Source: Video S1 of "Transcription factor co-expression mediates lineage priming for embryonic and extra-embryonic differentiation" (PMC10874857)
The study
The authors use a mouse embryonic stem cell (ESC) line in which two endogenous proteins carry fluorescent tags: SOX2, an epiblast and pluripotency factor, fused to GFP, and GATA6, a primitive endoderm factor, fused to mCherry. They compare culture media and ask how cells with different levels of the two factors behave.

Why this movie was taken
To follow single living cells and their descendants in steady-state culture in KOSR (KnockOut Serum Replacement) medium, with no differentiation treatment. Green is taken to be SOX2-GFP and red/orange GATA6-mCherry; a nucleus with both would look yellowish. The line also carries H2B-miRFP670, used to segment nuclei; no separate colour for it is identified in the frames. The small coloured balls appear to be tracking marks from Imaris, where cells were tracked by hand; their colour code is not given. Single panel, widefield microscope, one image every 15 min for 72 h, clock at lower right. Scale bar 10 µm.

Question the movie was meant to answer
How do the levels of the two reporters in individual cells and their progeny behave over time, including through cell division and cell death?

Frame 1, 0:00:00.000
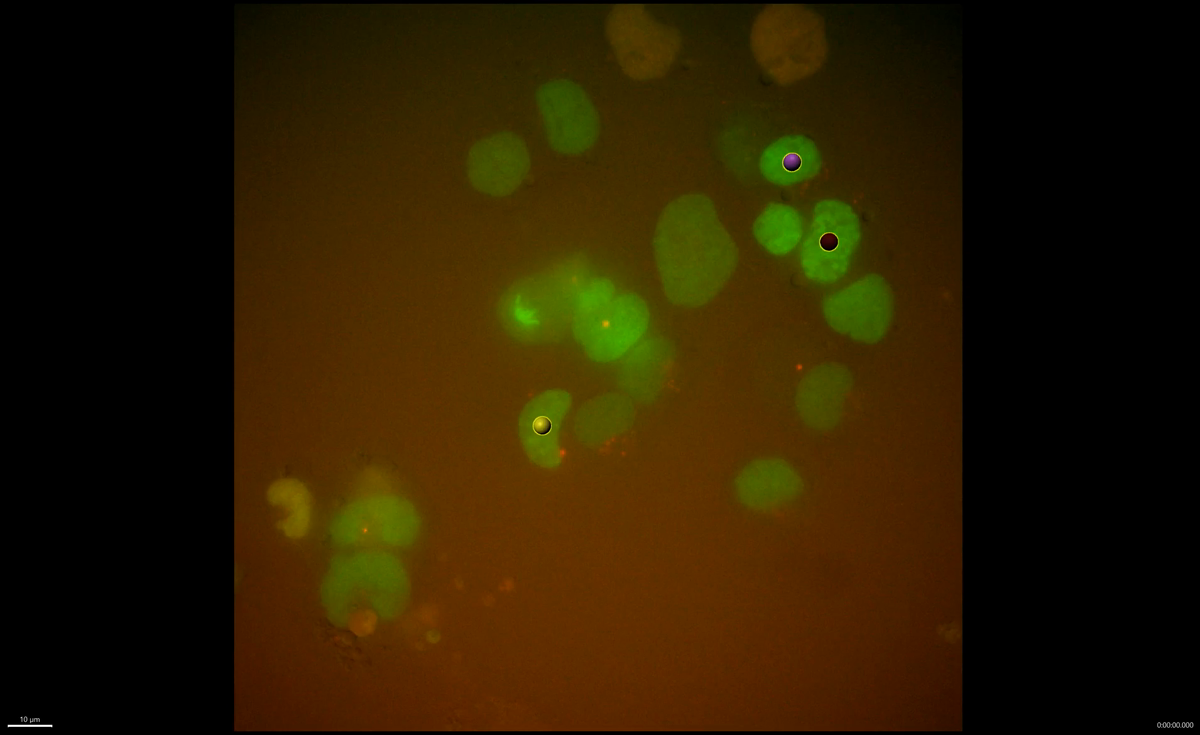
These mouse ESCs report two transcription factors that, in the blastocyst's inner cell mass, support opposing fates: SOX2 maintains the pluripotent epiblast programme with OCT4 and NANOG, while GATA6 drives primitive endoderm. Because both tags sit on the endogenous proteins, each nucleus reports the balance of synthesis, degradation and dilution at division. The movie asks whether a cell's SOX2/GATA6 state is stable and inherited, or drifts within a lineage, and whether it relates to division or death when no differentiation signal is added.

The culture is already heterogeneous. SOX2-GFP is strongest in nuclei packed in small clusters, including two of the tracked cells, and weaker in several more isolated nuclei, one of them large and probably flattened. Two nuclei at the edge of the group are dominated by GATA6-mCherry, and a small, indented nucleus beside the separate pair carries both signals, so the states appear graded rather than all-or-none. Uneven background makes low GATA6 hard to judge. One clustered cell appears to be in mitosis: SOX2 concentrates on a compact bar within a diffuse haze, consistent with its known retention on condensed chromosomes. The mCherry-channel specks outside nuclei are probably lysosomal or autofluorescent material, not active GATA6. One frame cannot show whether any cell is changing state.

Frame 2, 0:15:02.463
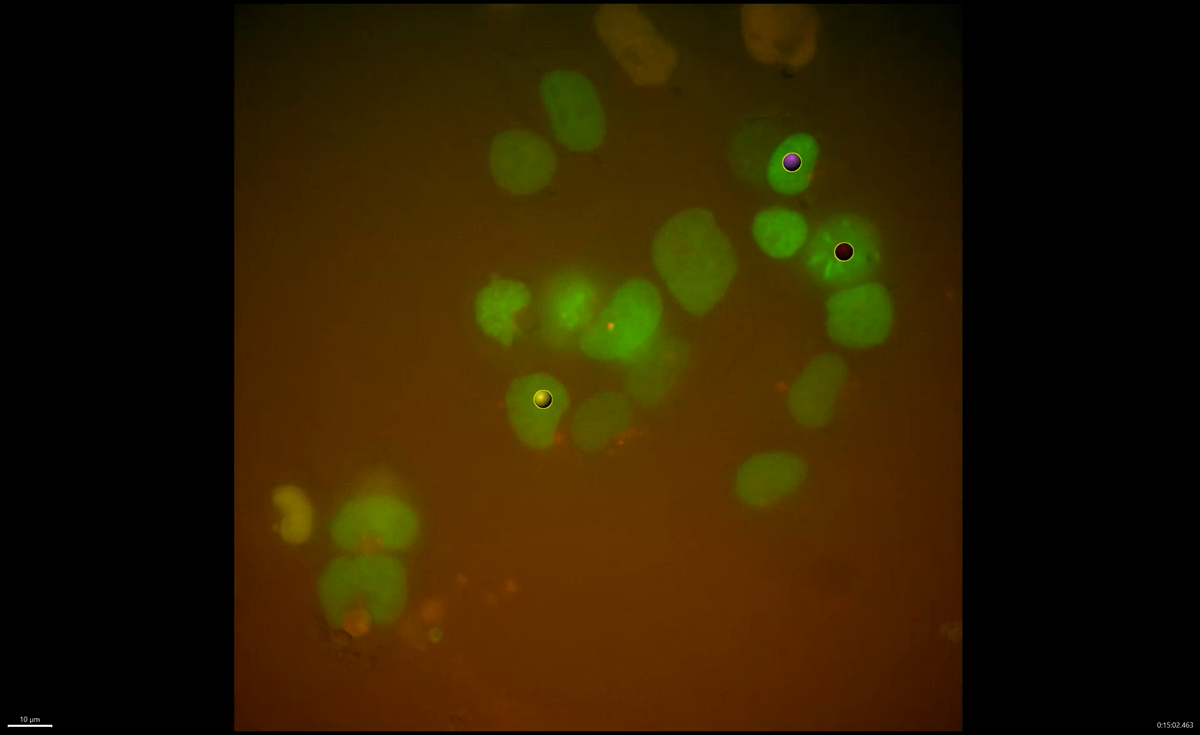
Two SOX2-positive cells are passing through mitosis. The cell that carried SOX2 on a compact bar has probably divided: in its place are a small, ragged, notched nucleus and a hazier, out-of-focus one, likely daughters whose nuclei are re-forming. Both are SOX2-positive, suggesting inheritance by both, though the focus difference prevents comparing their shares and the division itself fell between frames.

The tracked cell beside the small bright nucleus has entered mitosis. Its coarse, mottled nucleus, probably in prophase, has given way to SOX2-bright rods within a rounded haze, as expected in prometaphase. Once the nuclear envelope breaks down, unbound SOX2 spreads through the cytoplasm while a fraction stays on the chromosomes. The dimmer overall signal therefore probably reflects dispersal rather than SOX2 loss, and it should re-concentrate in the daughters.

Other nuclei shift and change shape, including the tracked crescent-shaped one, which is now rounder, but none visibly switches between SOX2 and GATA6.

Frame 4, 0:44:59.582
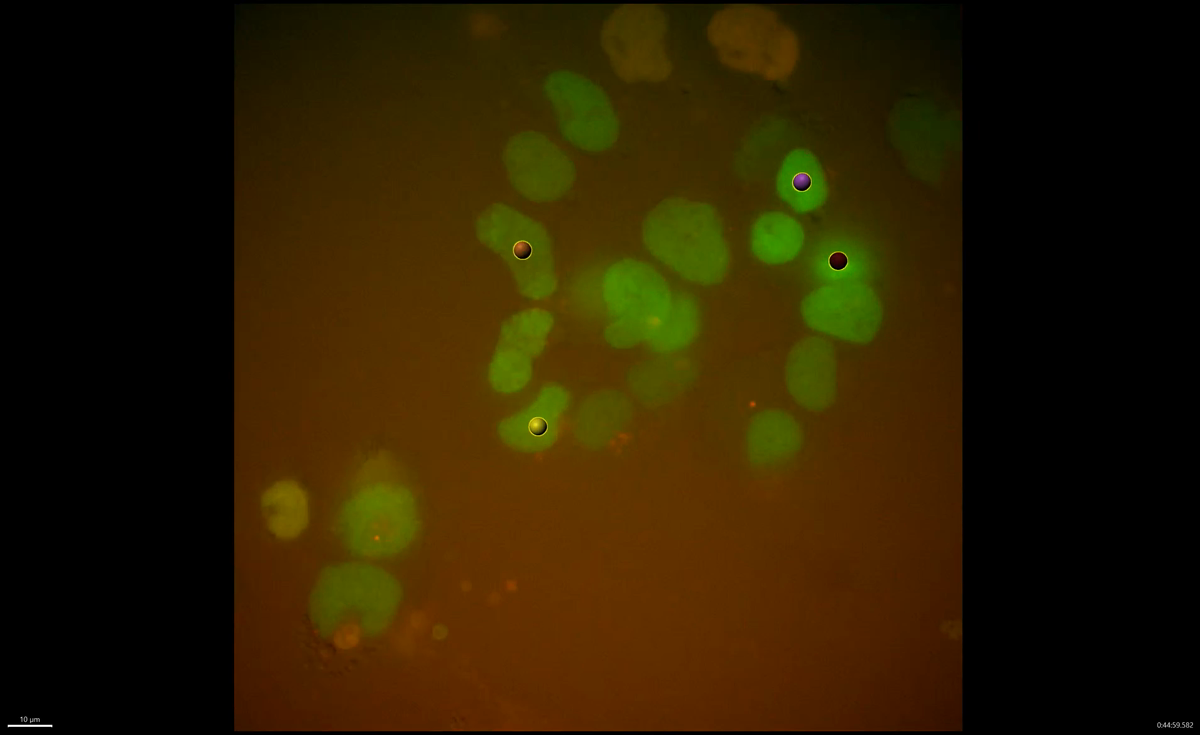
The recent division is completing: its daughters are rebuilding interphase nuclei and spreading apart, which supports the earlier reading of the ragged and hazy pair as sisters. The hazy one came into focus beside its sister before they separated. One, now tracked, has a long, bent nucleus; the other is narrow and pinched, probably squeezed as the cell moves, although two overlapping nuclei cannot be excluded. Both keep SOX2 without obvious GATA6 gain. The tracked daughter is dimmer than its sister, but decondensation and flattening spread the same protein over a larger area, so this need not mean unequal inheritance or SOX2 loss.

The other mitotic cell has drawn its scattered SOX2-bright rods into a compact central mass within a haze, consistent with chromosomes congressing toward metaphase. The tracking mark and blur hide the plate, and no separated daughters are visible yet.

Elsewhere nuclei deform and shift, as in motile cells, but their SOX2/GATA6 states appear unchanged.

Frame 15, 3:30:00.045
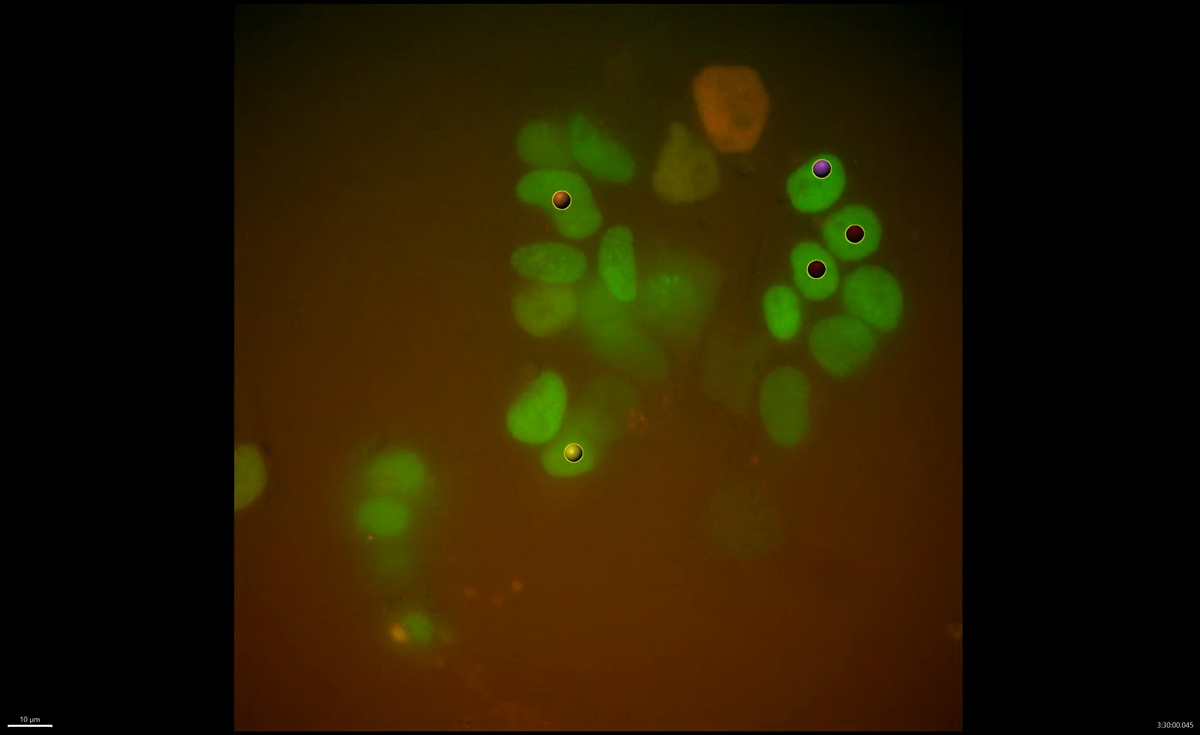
The SOX2-positive population is cycling actively, and SOX2 is passing to both daughters at division. The tracked mitotic cell split into two sisters by about 1:30; both now have compact, similarly bright SOX2 nuclei without obvious GATA6. This supports the earlier reading that its dimming was mitotic dispersal, with SOX2 re-imported as envelopes re-formed.

An untracked central cell and the upper cell of the separate pair also went from mottled chromatin to separating SOX2-bright masses, then paired nuclei. The lower cell of that pair followed: its chromatin became mottled by 2:15, condensed within a haze by 2:30, and from about 3:15 two dim SOX2-positive bodies draw apart in its place, probably its daughters, although both are out of focus. The large central nucleus has broken into faint bright fragments within a haze, consistent with mitotic entry.

The narrow, pinched nucleus became lobed, then smooth, favouring one deformed nucleus over two. The GATA6-dominated nucleus keeps its state without dividing. A mixed-signal nucleus now clearer beside the central daughters probably came into focus, so it is not evidence of GATA6 gain.

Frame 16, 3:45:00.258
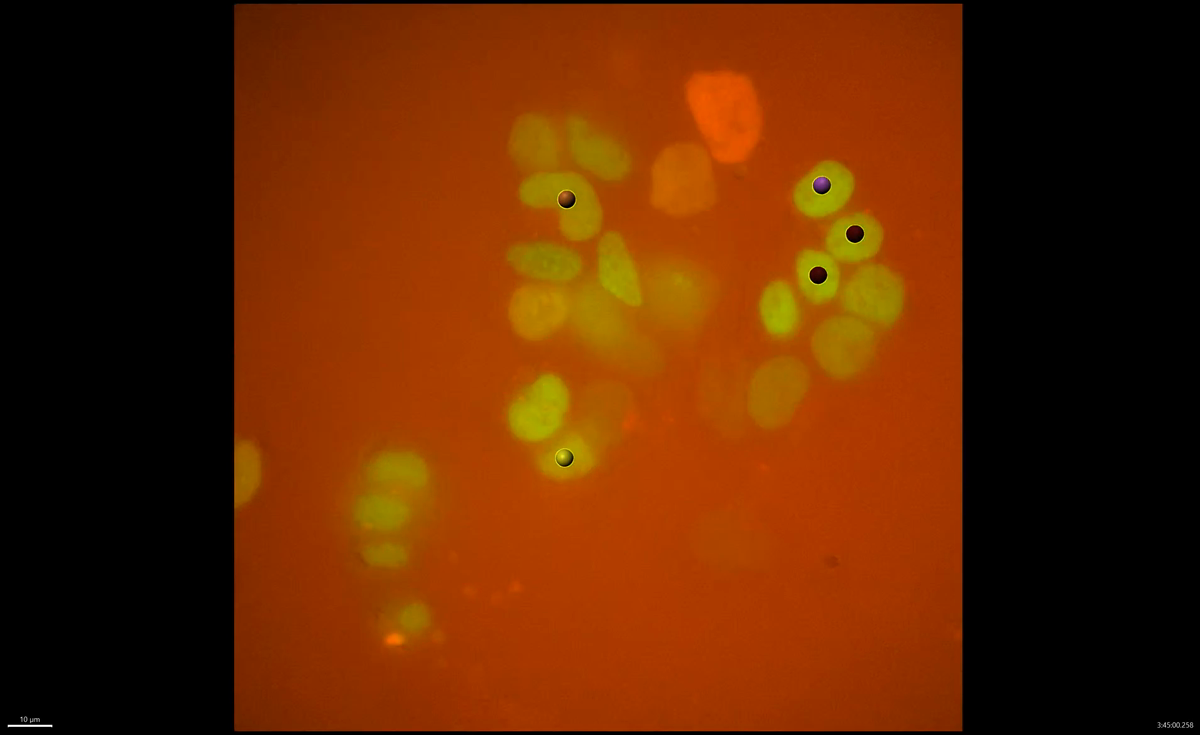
The cells have probably kept their SOX2/GATA6 states. The mCherry-channel rise also fills cell-free areas, as a weaker one did at 0:30, so it reflects background or illumination rather than GATA6 synthesis, and it makes SOX2-positive nuclei falsely look double-positive. Synchronous GATA6 induction in every cell within 15 minutes is also implausible, given the time needed for translation and mCherry maturation. Relative differences persist: the GATA6-dominated nucleus still stands out, its mixed neighbour and the mixed nucleus beside the central daughters remain intermediate, and the two tracked sisters still match each other.

In the former separate pair, a narrow SOX2-positive nucleus has sharpened out of the blur below the existing two. It is the upper of the two bodies that drew apart when the lower cell divided, so the suspected division is now well supported; refocusing and re-forming envelopes probably both contribute to its clearer outline.

The large central cell has lost its discernible bright fragments within the SOX2 haze. Its chromosomes may be congressing, but no plate or separated daughters can be resolved. No death is evident.

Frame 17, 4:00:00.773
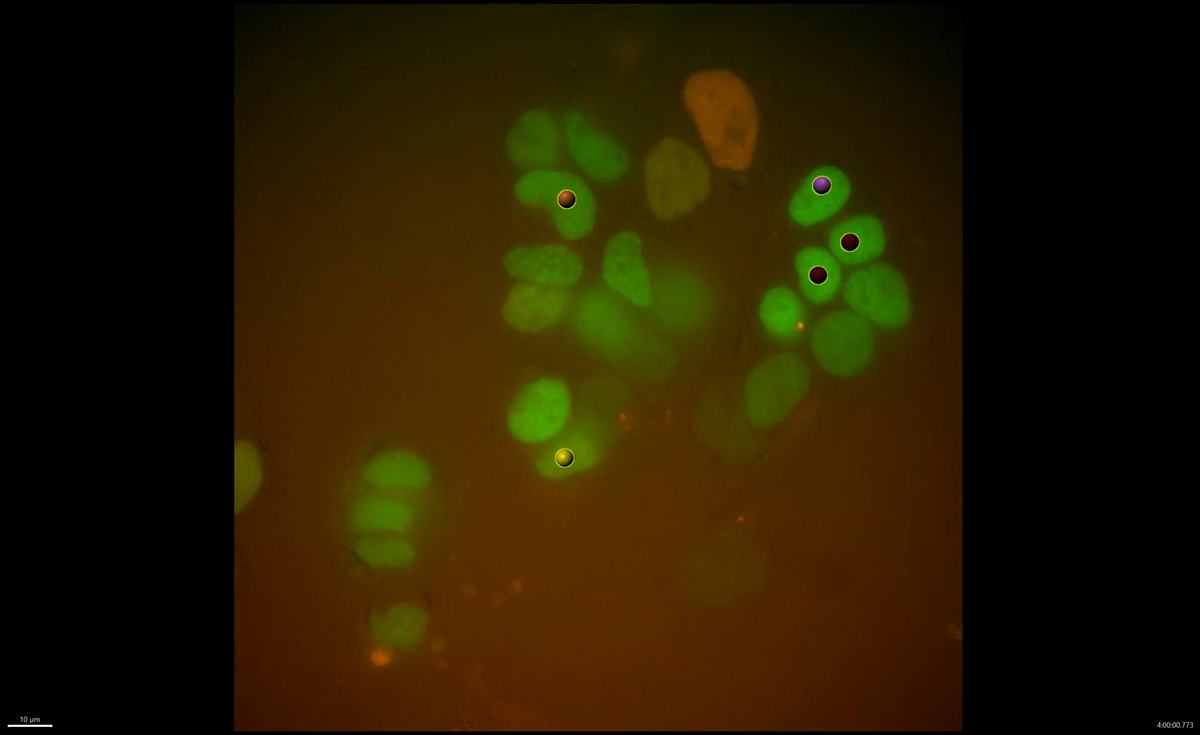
The cells kept their SOX2/GATA6 states. The diffuse mCherry signal has fallen sharply across cells and cell-free areas alike, and SOX2-dominated nuclei no longer look double-positive. This confirms the earlier apparent rise as a background artefact, since tagged GATA6 would not disappear from every cell, and from empty medium, together. The GATA6-dominated nucleus still stands out, and its neighbour and the nucleus beside the central daughters remain mixed, so graded states persist.

Recently divided cells look settled in interphase. The two tracked sisters remain similarly SOX2-bright, and the narrow nucleus in the former separate pair is broader, consistent with post-mitotic nuclear growth, though sharper focus may contribute. The rounded SOX2-positive nucleus now clear below it is very probably its sister: it is the other body that drew apart from the lower cell between 3:15 and 3:45.

The central cell that seemed to be in mitosis remains unresolved: two SOX2-positive hazes lie there, without a visible plate or clear daughters, and they could simply be neighbouring out-of-focus cells. No death is evident.

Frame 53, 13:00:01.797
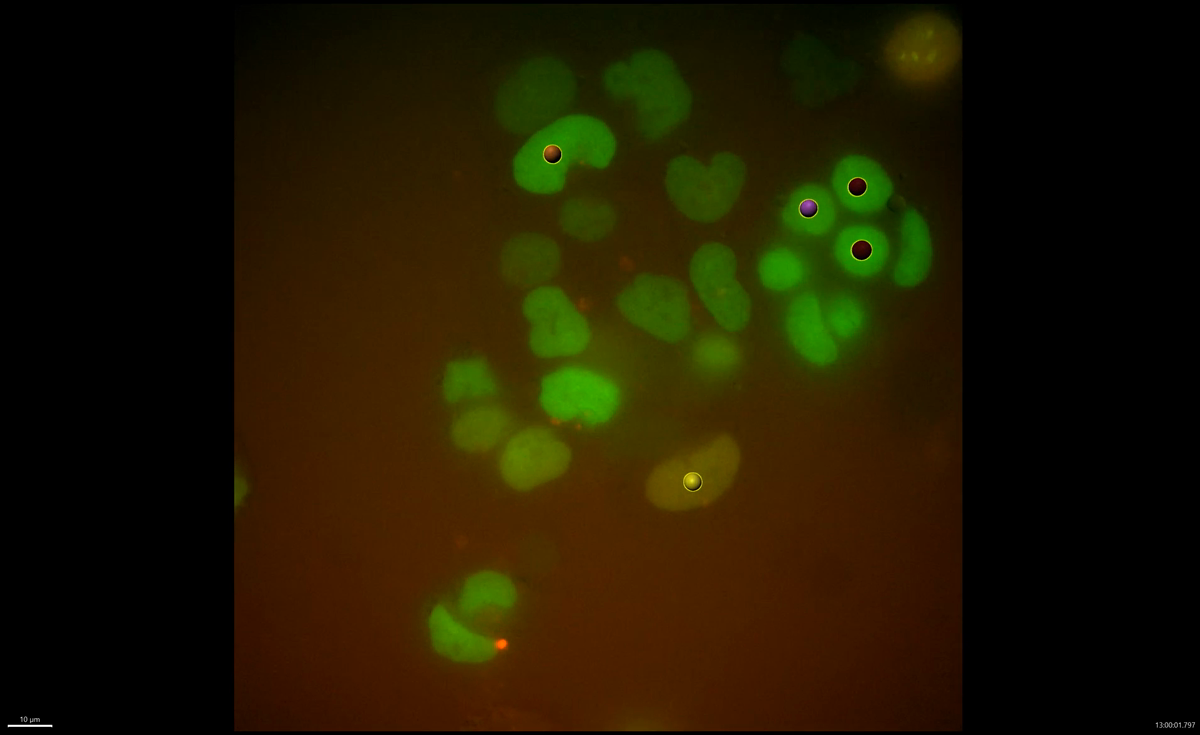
One tracked lineage is changing state within a cell cycle. The cell below the bright central nucleus began SOX2-dominated and becomes progressively mixed, most clearly after about 10:00. Its GATA6 signal rises roughly threefold by 13:00 while the local mCherry background falls, favouring real accumulation. Its SOX2 is weaker per unit area by about a third, but the nucleus has flattened to about 1.4 times its starting area, so total SOX2 has hardly changed: GATA6 is being added on top of SOX2 rather than replacing it. Known antagonism between the networks is therefore not yet visible here. No division is seen during its shift, so unequal partitioning is not required.

The change is not synchronous: the two tracked sisters, their tracked neighbour and the crescent-shaped nucleus (the bent daughter of the first division) stay SOX2-high. In the former separate pair's group, one nucleus also becomes mixed between about 6:00 and 8:00, while the lower cell's two daughters stay SOX2-positive and move together.

Division continues meanwhile. A SOX2-high cell beside the tracked sisters condensed by 8:45 and left two SOX2-positive nuclei by about 9:30. The large central mitotic cell re-formed a lumpy SOX2-positive nucleus by 5:00; a sister is not certain. The GATA6-dominated cell looks more mixed as it migrates outward, then rounds up at the edge with bright chromosome-like spots, suggesting mitosis. No death is certain.

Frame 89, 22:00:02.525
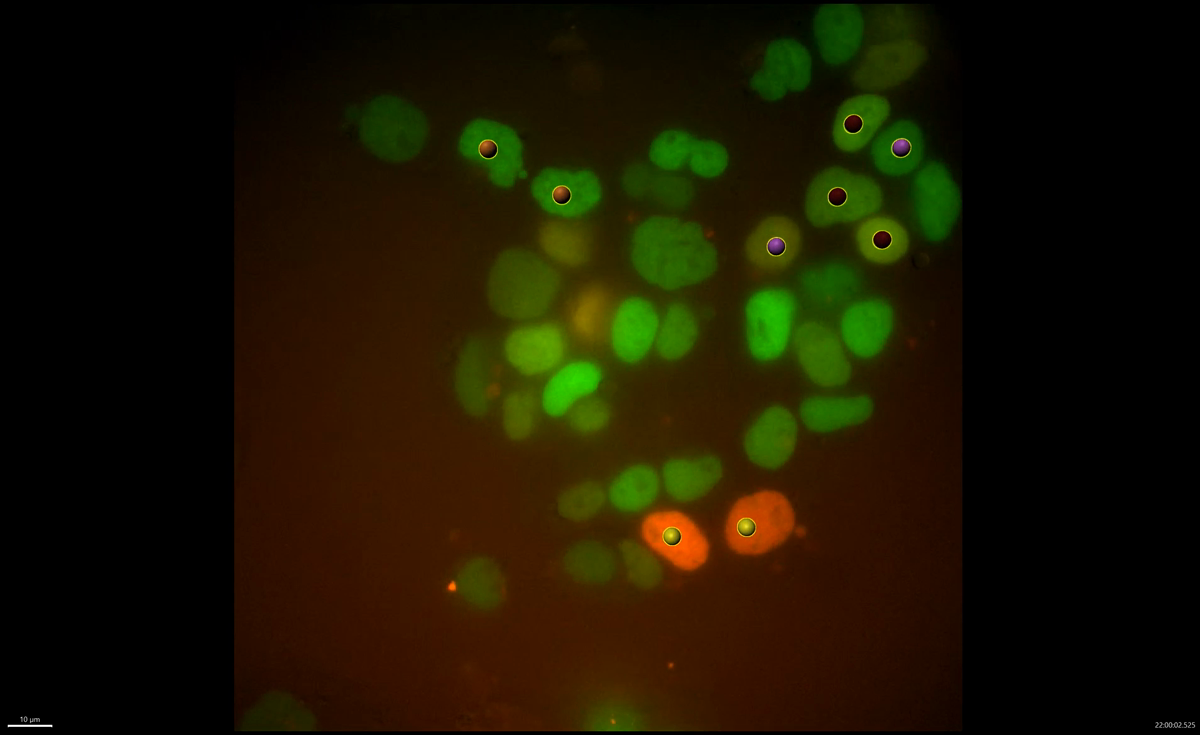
GATA6 is now activating strongly in one lineage. The mixed tracked cell gained GATA6 steadily from about 16:00, condensed its chromatin by 17:45, and at 18:15 was a GATA6-filled cell with SOX2 still bright on its chromosomes. By 19:45 it had split, and by 20:30 its two daughters were GATA6-high and SOX2-poor, and they stay bright as they enlarge. Total SOX2 had held roughly steady while GATA6 rose, then fell several-fold across this mitosis. Dilution by one division cannot do that, so SOX2 was probably degraded, or not replaced, as GATA6 took over. The GATA6 rise began before division and both sisters share it, fitting an inherited programme; GATA6 is known to activate its own gene within hours (PMC9308780), which this movie does not test.

Division does not itself impose this fate. The tracked crescent-shaped cell (the bent daughter of the first division) reached a metaphase-like plate near 19:00, and both its daughters remain SOX2-high, as do those of its untracked sister, the bright central cell. An untracked mixed cell beside that one divided near 17:15 into two mixed daughters.

The tracked neighbour of the two sisters divided by 14:45; one daughter stays SOX2-dominated while the other becomes mixed. The two sisters divided between 16:45 and 17:30. One left two nuclei; the other left a long curved mass that rounded into a single large nucleus with a small body beside it, so its separation may have failed. Their descendants show modest GATA6 gain. No death is clearly visible.

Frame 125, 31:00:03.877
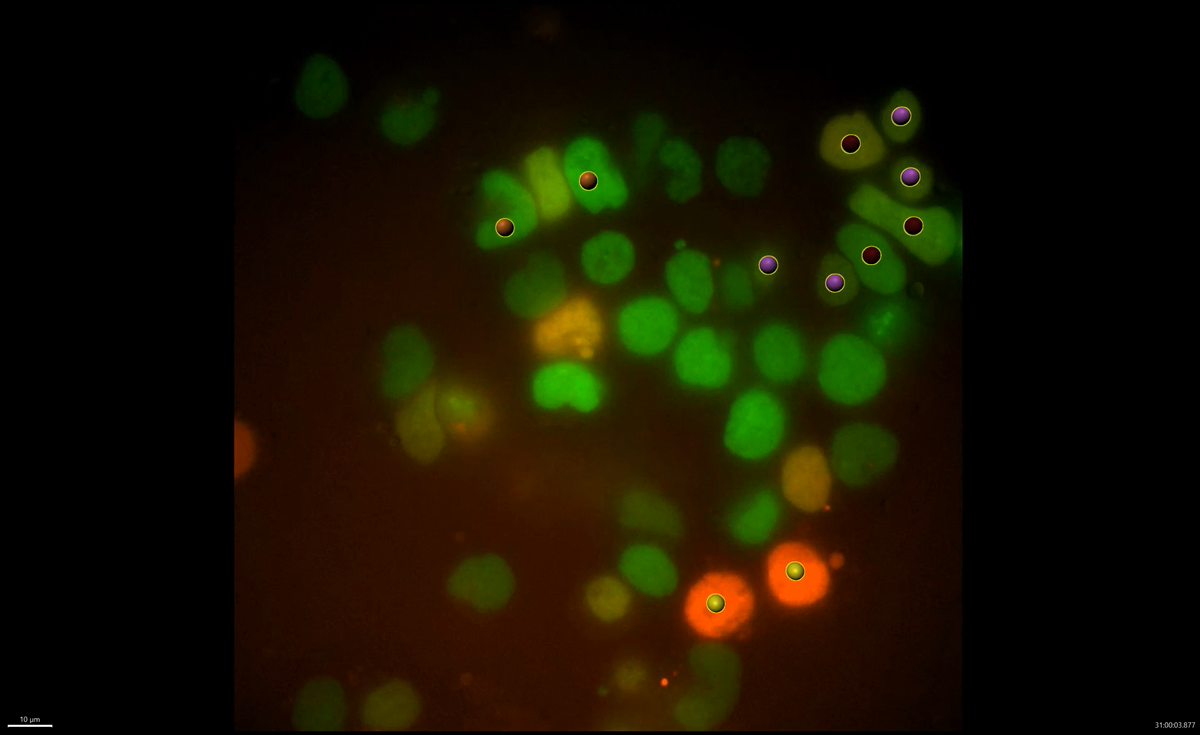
GATA6-high identity is being maintained, while mixed states prove less committed. The two tracked GATA6-high sisters stay SOX2-poor, and from about 26:30 their GATA6 signal strengthens without a matching background rise, consistent with continued synthesis; rounding may concentrate it.

A second, untracked cell near them moves from SOX2-dominated to mixed between about 25:00 and 31:00 without visible division, while close neighbours stay SOX2-high. This again suggests a cell-specific switch within one cycle. The tracked daughters of the crescent-shaped cell also hold SOX2.

The mixed, tracked daughter of the sisters' neighbour takes another course: both reporters fade before it divides between about 29:30 and 31:00, leaving one dim and one barely detectable daughter. Reduced levels or focus could explain this. Its SOX2-dominated sister divides in the same window, giving small, dim, mixed daughters.

The large untracked central cell shows SOX2-bright chromosomes near 26:30 and two SOX2-positive products by 29:30. No death is certain.

